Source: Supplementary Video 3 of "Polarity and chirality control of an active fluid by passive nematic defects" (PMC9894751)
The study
The authors work with purified proteins, not cells. Kinesin motors attached to a fluid lipid bilayer propel short (about 2 µm), stabilised, fluorescent microtubules, fuelled by ATP. Short actin filaments (about 0.8 µm), pressed onto the bilayer by a crowding agent (methylcellulose), form a passive nematic: a layer whose filaments share a local orientation, except at point defects. The authors ask how this layer affects the microtubules gliding in it.

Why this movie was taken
It is part of the basic description of the system. Cyan shows the microtubules; the actin is not displayed. Two microtubule fields are shown side by side; the paper does not say how they differ or give their microtubule density. Imaging is by TIRF microscopy at room temperature, one frame every 5 s. The clock (minutes:seconds) runs from 00:00 to 10:25. The right panel is blank by the last frame, probably because that recording is shorter. Scale bars 50 µm.

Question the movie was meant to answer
How are microtubules distributed while gliding in the actin layer, and how do their directions of motion compare with those of their neighbours?

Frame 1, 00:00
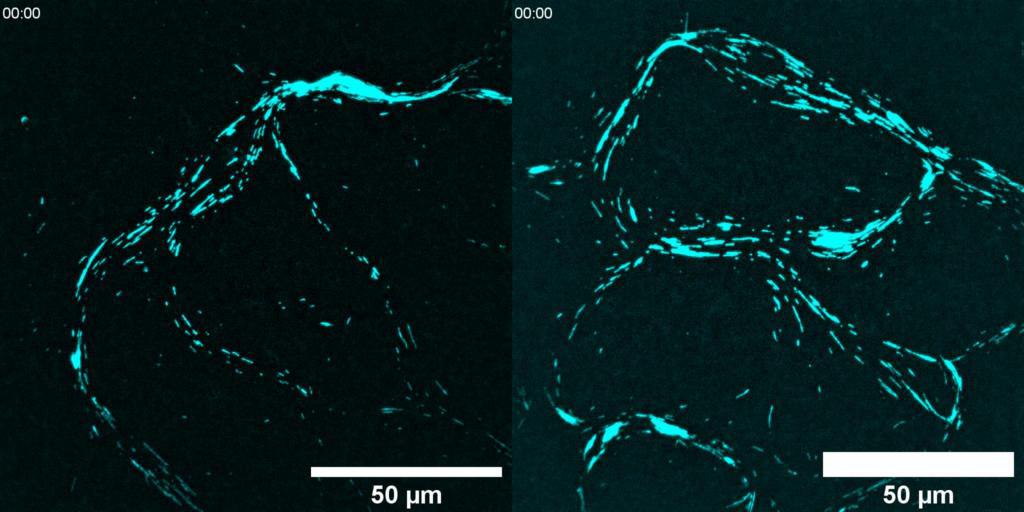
Kinesins anchored in a fluid lipid bilayer hydrolyse ATP and step toward microtubule plus ends, so each stabilised microtubule is propelled with its minus end leading. Because the anchors can slip in the lipid, a microtubule keeps only part of the motors' stepping speed and can probably be steered by weak forces. Those forces could come from the undisplayed actin, which methylcellulose presses into a nematic layer. Kinesin does not walk on actin, so this layer is passive, but it should resist a rod crossing its filaments more than one sliding along them, and passing microtubules may reorient it in turn. A nematic sets an axis without choosing a way along it, so the test is whether neighbours share a direction of travel.

At the start of the recording the microtubules are already far from evenly spread. In both fields they occupy curved lanes tens of micrometres long that merge and fork around nearly empty regions, with only a few isolated filaments there. Within lanes they lie mostly parallel to the local path, loosely spaced in places and packed into dense clusters elsewhere, as in the close-up. Crowding by methylcellulose may also promote this bundling. Alignment is therefore clear, but a single frame cannot reveal polarity: parallel neighbours could be moving together or in opposite directions.

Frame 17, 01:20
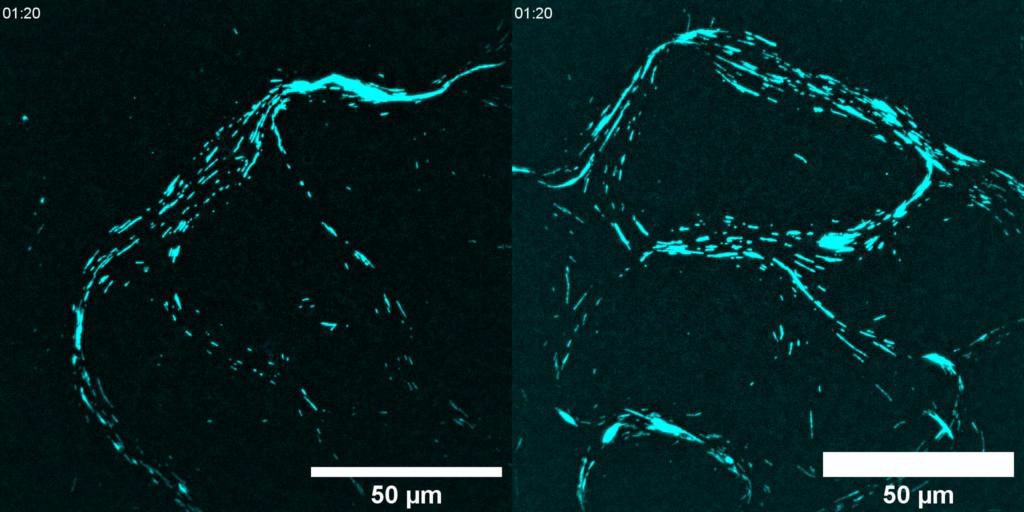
Microtubules glide in polar streams through a lane network that mostly stays put, so the lanes are lasting tracks with directed traffic. Around the large loop, the filaments that can be followed circulate in one sense: along the upper lane to the apex, down the left side, along the loop-facing edge of the lower lane, and up the right side. In the other field, the splayed lane and the side branch both run toward the junction. Typical speed is just under 0.2 µm/s; a lone microtubule crossing the empty region inside the loop covers about 16 µm in 80 s. The actin probably holds these routes as aligned filaments, though recruitment by other microtubules could do the same. A nematic gives no sense of direction, so something else must sort polarity.

Sorting is not complete. Part of the lower lane's stream bends into the oblique branch, making it narrower, while thinner files from that branch enter the lower lane the opposite way, within about 2 µm. At the loop's left side, one strand now curves outward as a sparser file lines the inside. Dense clusters stay in place, perhaps through jamming or continual exchange.

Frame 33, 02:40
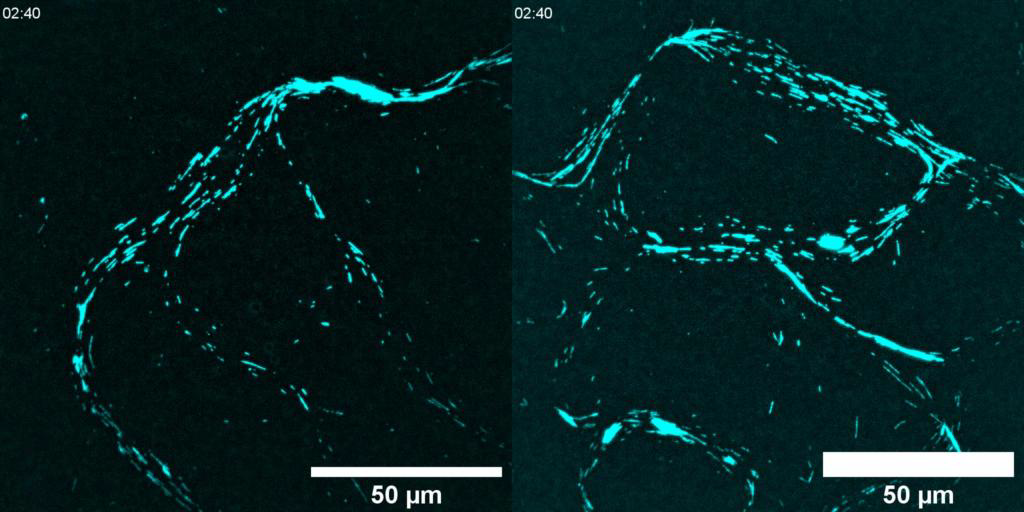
Microtubules are redistributing along persistent routes, and two opposed streams now share the oblique branch. A file from the loop's left side joins the lower lane and glides on into the branch, heading outward. Meanwhile a dense clump slides in from the curved link at the branch's outer end, heading the other way. By 02:40 this clump has packed the outer stretch into a narrow, nearly continuous bundle, while the link behind it has thinned to scattered filaments. Motors supply the propulsion; actin alignment and encounters between microtubules probably gather the filaments, but their roles cannot be separated with actin undisplayed. An axis shared by both directions is what a nematic guide would allow.

Lanes also loosen: the single arc at the loop's right corner opens into several strands, some leading outward. The dense cluster on the lower lane stays put as its elongated edge becomes compact, shrinking to less than half its first area, so it behaves more like a trap than a travelling group.

The lone microtubule inside the loop now covers only about 9 µm in 80 s, so the earlier 0.2 µm/s was not a steady speed; variable anchor slip or actin drag could explain this.

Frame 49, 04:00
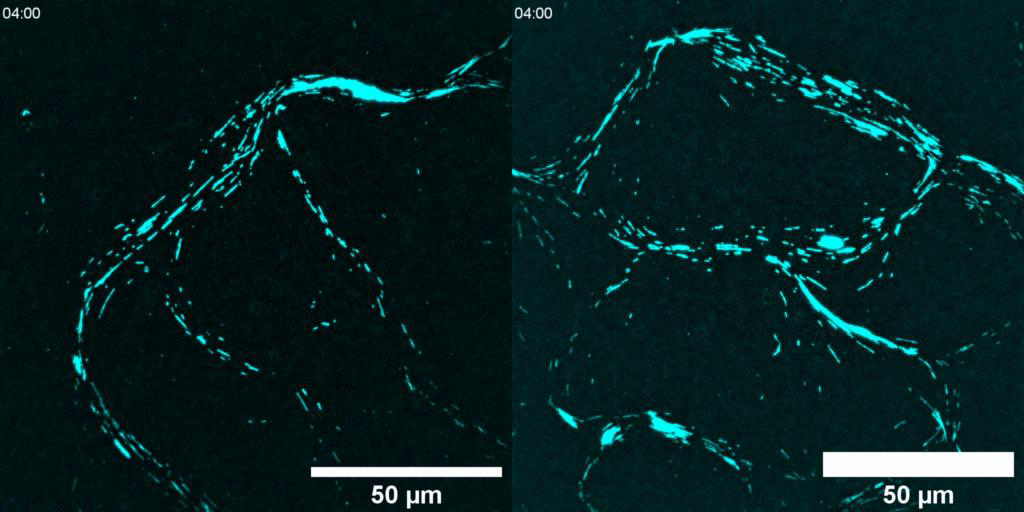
Traffic keeps re-sorting microtubules among lasting routes, and several routes sharpen into single files. In one field, scattered filaments on the side branch below the thick bundle line up one behind another, all heading for the junction; the bundle itself keeps its place but becomes somewhat thinner. Such narrow files suggest a guiding trail, probably actin aligned by earlier passages, although the actin is unseen.

Around the loop, the inner file on its left side empties, the forked right corner narrows again, and a few separate filaments keep leaving along an arc outside that corner. The dense cluster still holds its place.

The lone microtubule covers about 15 µm in 80 s, again near 0.2 µm/s, and turns gradually with no neighbour touching it, so collisions are not needed for steering.

In the oblique branch, the thick part creeps inward toward the lower lane while clumps from that lane still push outward into it. They meet head-on and pile up near the middle of the branch, so opposed streams sharing one axis probably slow and thicken each other there. Elsewhere close neighbours almost always glide the same way.

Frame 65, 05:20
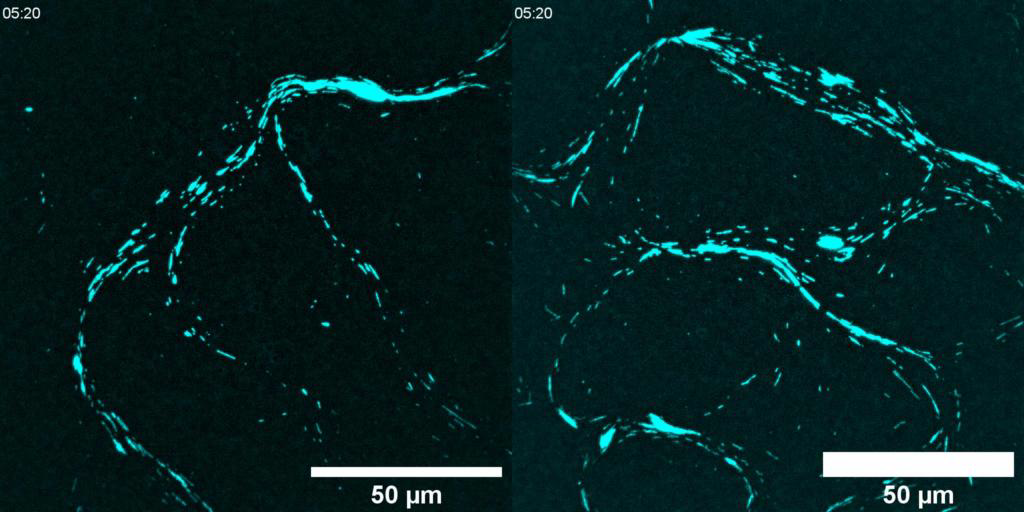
A dense bundle of microtubules leaves the oblique branch and turns into the lower lane, gliding away from the junction at roughly 0.2–0.3 µm/s. A clump travelling the opposite way along the lower lane reaches the junction at about 04:40 and overlaps it. The continuous thick strand that appears over about 20 µm therefore comes partly from two groups meeting; its tip advances faster than filaments glide. Most members leaving the branch share polarity, but the strand as a whole is not one cohort. On its loop-facing side, about 2 µm away, another dense clump creeps toward the branch at under 0.1 µm/s, so opposing filaments slide past each other in separate ribbons.

The dense cluster stays put as this traffic passes beside it, supporting a trap. Behind the bundle, thinner files keep the branch occupied. Elsewhere, the loop's right corner thins while the file arriving from outside feeds the upper lane more continuously, and scattered microtubules line up into a second arc that climbs into the lower lane from below. Actin realigned by passing microtubules probably keeps such routes available, with motor-driven traffic deciding which are full.

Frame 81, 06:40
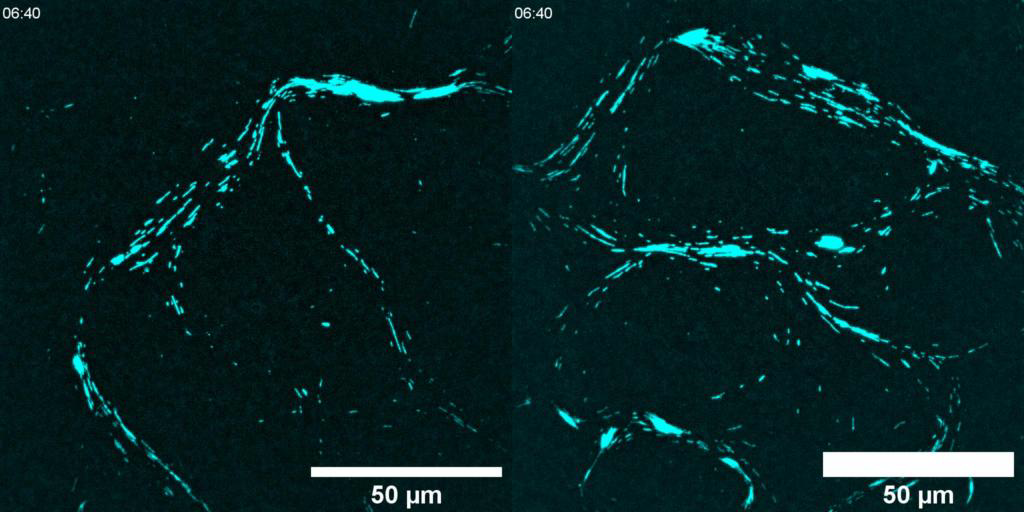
The microtubules travel as cohorts, and the packed bundle now clears the oblique branch. Its trailing end withdraws around the bend into the lower lane, covering about 25 µm in 80 s, a normal gliding pace, so most members leaving the branch probably share polarity. The branch behind it persists as looser, splayed files, though another thick clump there barely moves. A route can therefore outlast the traffic filling it, as expected if the unseen actin holds its alignment.

Individual files strengthen the case for local co-movement. On the side branch below the thick bundle, successive filaments travel toward the junction. Inside the loop's left edge, a short file advances about 17 µm away from the upper lane.

Direction is not global, however: another file from the loop's left side enters the far end of the lower lane against the oncoming bundle, and thinner files glide against it along both of its edges. The opposing microtubules pass one another in adjacent ribbons a few micrometres apart or less, rather than stopping or turning back. This fits actin guiding along an axis without selecting polarity. The dense cluster beside them still holds its place.

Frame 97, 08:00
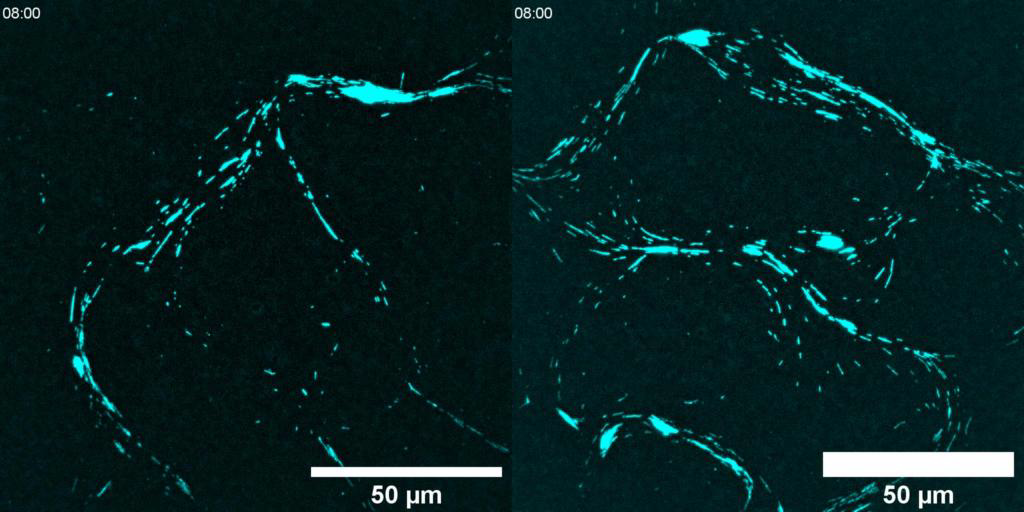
Opposing microtubule traffic continues side by side in the lower lane, in separate files. The packed bundle from the oblique branch keeps gliding away from the junction, its rear withdrawing about 18 µm. Along the loop-facing edge, only a few micrometres away, a small row glides the opposite way toward the dense cluster, and more filaments do so along the lower edge, so the bundle is flanked on both sides. The short file inside the loop's left edge also reaches the loop-facing edge, bending to join its direction. Microtubules therefore share an axis locally while direction is sorted into parallel streams. Actin can supply the axis; collisions, or asymmetric defects in the actin, probably do the sorting, though mixing inside bundles remains hidden.

Behind the bundle, successive clumps travel up the branch, one by about 20 µm, so the train breaks up while keeping its polarity. The clump that barely moved there now slips inward too, so it was not permanently trapped. Along the upper lane, scattered filaments heading for the apex pack into a continuous outer band, while the dense clusters at the loop's apex and beside the lower lane stay put.

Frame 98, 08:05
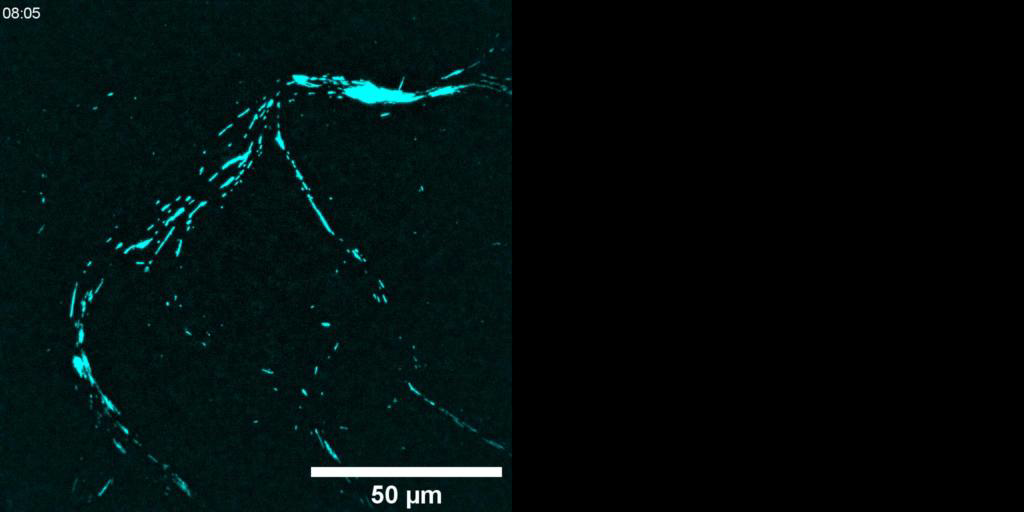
The microtubules in the remaining field hardly rearrange in these 5 s, as expected for gliding near 0.2 µm/s: each moving filament advances roughly 0.7 µm, less than its own length. The thick bundle, the splayed lane descending from the junction and the single-file side branch all keep their paths. Even so small a step shows direction where filaments are separate: in the splayed lane, every filament that can be followed shifts toward the junction, so close neighbours there travel together. Filaments buried in dense clumps cannot be judged this way.

The field with the large loop goes blank all at once, background included, so its recording has probably ended. Motor failure, ATP depletion or microtubule detachment would not erase the whole field between frames, and the other field is unaffected. The opposing streams in the lower lane therefore cannot be followed further: we cannot tell whether they stay sorted or mix, or whether the dense cluster beside them eventually releases its filaments.

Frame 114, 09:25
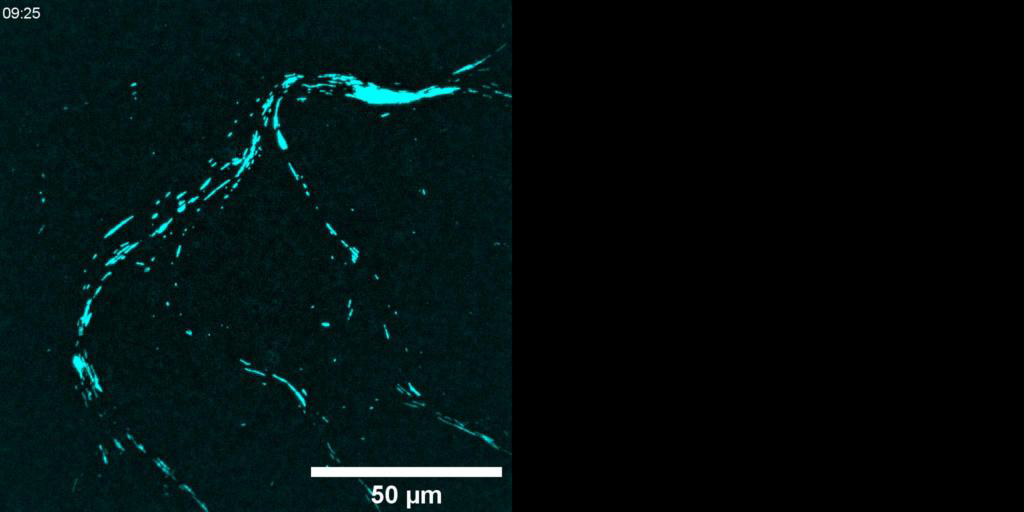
Two streams of microtubules converge on the junction and enter the lane of the thick bundle. In the splayed lane, a rod about 10 µm long, probably several filaments end to end, glides up the outer edge, advancing about 22 µm in 80 s (nearly 0.3 µm/s). Clumps nearer the junction head the same way more slowly, and the curved gaps at both ends of the lane fill in. Neighbours that can be followed share a direction, though hidden opposing ones remain possible.

On the side branch, filaments pack into a short clump that bends around the junction, leaving the branch sparser. The thick bundle persists, its dense core drifting about 4 µm farther from the junction, perhaps through slow release at the front as newcomers queue behind.

Below, in the sparse region, another cohort moves about 18 µm along a curve, keeping its file. It retraces a curve that many filaments followed in the opening minutes and that had since nearly emptied, so the path outlasts its traffic; actin that kept its alignment probably holds it. A lone filament beside the splayed lane stays put throughout, perhaps poorly engaged by motors or snagged.

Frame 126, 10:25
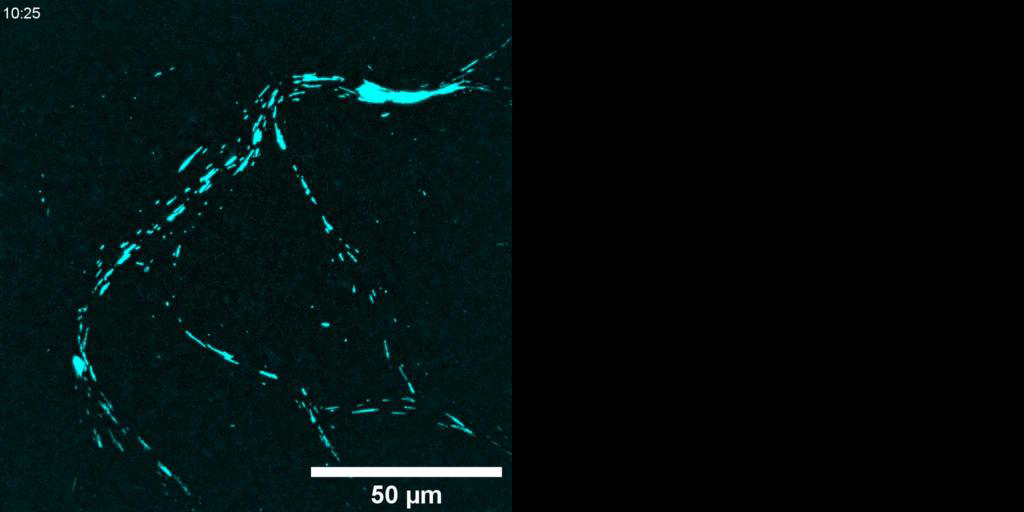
Microtubules reopen a little-used route while the busier ones keep carrying traffic. Part of the file entering from the lower corner turns off the side branch and crosses a sparse gap of about 25 µm, reaching the lane of the curving cohort by 10:25; others continue up the side branch. The line is not new: a packed rod glided along the same one in the first 80 s, and single filaments used it since. The unseen actin therefore probably offers both paths at this fork, and what changes is how many filaments take each.

The curving cohort advances about 17 µm in 60 s and lengthens as trailing filaments fall behind, yet keeps its file. In the splayed lane, the outer rod covers about 26 µm (over 0.4 µm/s), faster than before, while inner clumps travel the same way more slowly. Neighbours thus share direction without sharing speed, perhaps because crowding slows dense groups.

The short clump below the junction and the thick bundle persist as filaments stream around them, so density remains uneven despite constant motion. Opposing traffic is scarcely seen here, whereas the other field carried it in adjacent streams: polarity is sorted locally, without a global direction.

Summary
Membrane-anchored kinesins use ATP to propel microtubules, while the passive actin layer, not displayed, probably supplies preferred axes. Microtubules already occupy curved, branching lanes at 00:00, and most of that network outlasts the traffic within it. From the first frames the lanes carry polar streams: around the large loop, filaments circulate in one sense along all four sides. In its lower lane and oblique branch, opposing streams share an axis until the recording ends at 08:00. A dense clump packs the branch from its outer end by 02:40, meets outgoing clumps, then enters the lower lane as a bundle (05:20–06:40), passing files that glide the other way.

In the other field, the splayed lane and side branch converge on the junction and feed the thick bundle, whose core ends up farther from it (10:25). A cohort crosses a sparse gap between 09:25 and 10:25, along a line that a rod had used by 01:20. Trackable filaments glide at roughly 0.1–0.4 µm/s, while several dense clusters barely move. Motors drive motion; actin alignment together with encounters between microtubules probably determines routes and crowding.

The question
The movie answers both parts. Microtubules concentrate in curved lanes and dense clusters separated by nearly empty regions, from 00:00 to 10:25. Trackable neighbours mostly glide the same way: within 5 µm, at least 95% of pairs are parallel in the field with the thick bundle and about 80–95% in the looped field. Most of the rest are opposed, in adjacent streams a micrometre or more apart. This is local polar order without a global direction. Another movie of the study, without an actin nematic, shows no lanes, and close neighbours there are as often opposed as parallel. So the actin layer matters, though this movie does not show how. Minority filaments inside dense bundles remain unresolved.

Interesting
First, dense clusters hold position beside moving traffic: one on the lower lane and others on the arch below it (00:00–08:00), and one at the other field's outer bend (to 10:25). They could be jams of opposing microtubules or traps at actin defects. In another movie of the study, microtubules gather at a +1/2 defect and later leave largely to one side, which makes defects plausible and could also sort polarity. Persistence is certain; the cause here is a guess. Imaging actin and photobleaching clusters would test location and exchange.

Second, routes are reused after nearly emptying: the curve followed by the late cohort (08:05–10:25) and the sparse gap (09:25–10:25) both carried traffic earlier. Reuse is certain; whether the actin template was there from the start or was reinforced by earlier passages is not. Two-colour imaging before and after passage, with cross-linked actin as a comparison, would test this.

Third, a packed rod in the splayed lane glides faster (over 0.4 µm/s) than its inner neighbours. Longer assemblies may engage more motors and slip less, or inner clumps may be jammed. With one clear example, confidence is low. Tracking speed against length, density and motor concentration would separate these.

